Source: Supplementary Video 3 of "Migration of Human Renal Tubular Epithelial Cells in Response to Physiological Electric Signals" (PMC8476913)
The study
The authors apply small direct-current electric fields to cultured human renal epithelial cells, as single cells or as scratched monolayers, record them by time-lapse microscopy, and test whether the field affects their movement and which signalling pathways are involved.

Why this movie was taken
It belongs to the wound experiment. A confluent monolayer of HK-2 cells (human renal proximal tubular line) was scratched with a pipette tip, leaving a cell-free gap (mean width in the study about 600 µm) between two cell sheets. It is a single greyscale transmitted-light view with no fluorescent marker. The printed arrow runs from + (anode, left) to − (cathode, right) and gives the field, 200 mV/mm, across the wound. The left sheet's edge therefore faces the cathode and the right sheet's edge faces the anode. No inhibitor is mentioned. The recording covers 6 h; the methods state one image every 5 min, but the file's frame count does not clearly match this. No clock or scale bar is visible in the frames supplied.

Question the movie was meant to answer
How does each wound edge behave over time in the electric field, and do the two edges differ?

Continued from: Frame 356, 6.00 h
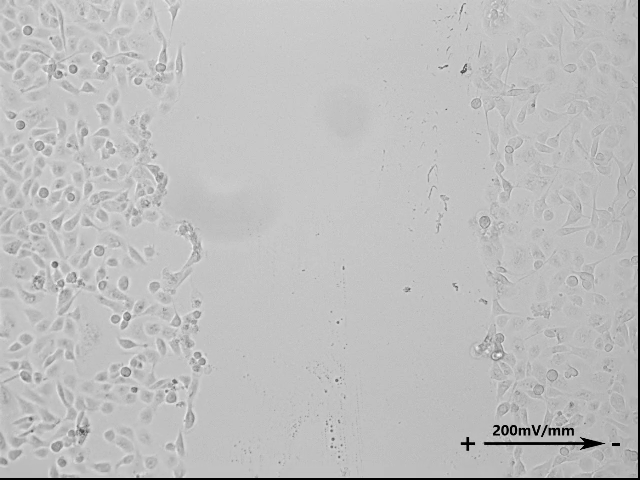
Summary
HK-2 proximal tubule cells close a gap by spreading, gripping exposed surface and pulling or pushing neighbours. An applied field can bias that movement by polarising signalling, which this movie cannot show. During the first 0.6 h neither margin advanced; cells retracted and blebbed after the scrape, and some edge cells collapsed. By 1.35 h, spindle-shaped cells in both sheets had flattened into a more continuous layer, while scattered cells fragmented, probably by apoptosis. From about 1.4 h both margins crept inward, and cells behind each edge followed. By 3.4 h one anode-side cell had left its sheet. The anode-side advance then continued to the end, with leaders repeatedly stalling, retracting or dying and some rounded cells dividing, whereas the cathode-side advance faded after about 4.3 h.

Measured against fixed residue, the anode-side margin advanced by about 11% of the starting gap (11–13% in its upper and lower parts, about 6% in its upper-middle), and the cathode-side margin by about 5%. The wound stayed roughly 85% open.

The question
The movie answers it partly. Both edges advance, and they differ in extent and timing. Between about 1.4 and 3 h they move inward at broadly similar speeds, the cathode-side one against the field. The anode-side edge then leads, gaining about 4% of the gap after 4.3 h, while the cathode-side edge gains almost nothing more but never retreats. Over that change, cells behind the cathode-side edge turn from anodal to slight cathodal movement. This fits a free-edge cue at both margins plus a cathodal bias that becomes apparent over hours, adding at one edge and opposing at the other. In the companion movie of single human tubular cells in the same field, most cells I could track moved cathodally, which makes that bias plausible. One wound without a field-free or reversed-field comparison cannot exclude unequal damage, density or cell health, so the field's causal role remains unproven here.

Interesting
First, the interiors may report the field better than the edges. Cathodal drift reaches deep into the anode-side sheet: the granular centre of a broad pale patch, probably one giant thin cell, moves with its neighbours between 0.42 and 6.00 h. From about 4.9 h the cathode-side interior also leans cathodally although its margin holds. In MDCK sheets, edge cells are less field-sensitive than the bulk and keep an outward cue (PMC10925272). I am fairly sure of the drift, less of the cathode-side reversal, where few cells are trackable, and unsure of the cause. Tracking nuclei with traction-force imaging in unwounded sheets, with field off and reversed, would separate sensing from pulling or pushing.

Second, several edge cells lie lengthened across the field at 4.65 and 6.00 h. This could be field alignment or guidance by the margin; confidence is low because one shortened again at 5.32 h. Cutting wounds at different angles to the field would test it.

Third, dying cells occupy both margins, and the anode-side stretch that advanced least is where edge cells collapsed at 0.42 h and their remnants stayed fixed for hours. Such cells may hinder advance, or merely mark scrape damage; elsewhere they are carried by living neighbours. In strongly adherent keratinocyte sheets, the field itself can damage the leading edge (PMC8307614), but here cells died in both sheets. Annexin V and caspase reporters, with caspase inhibition and no-field controls, would test it.

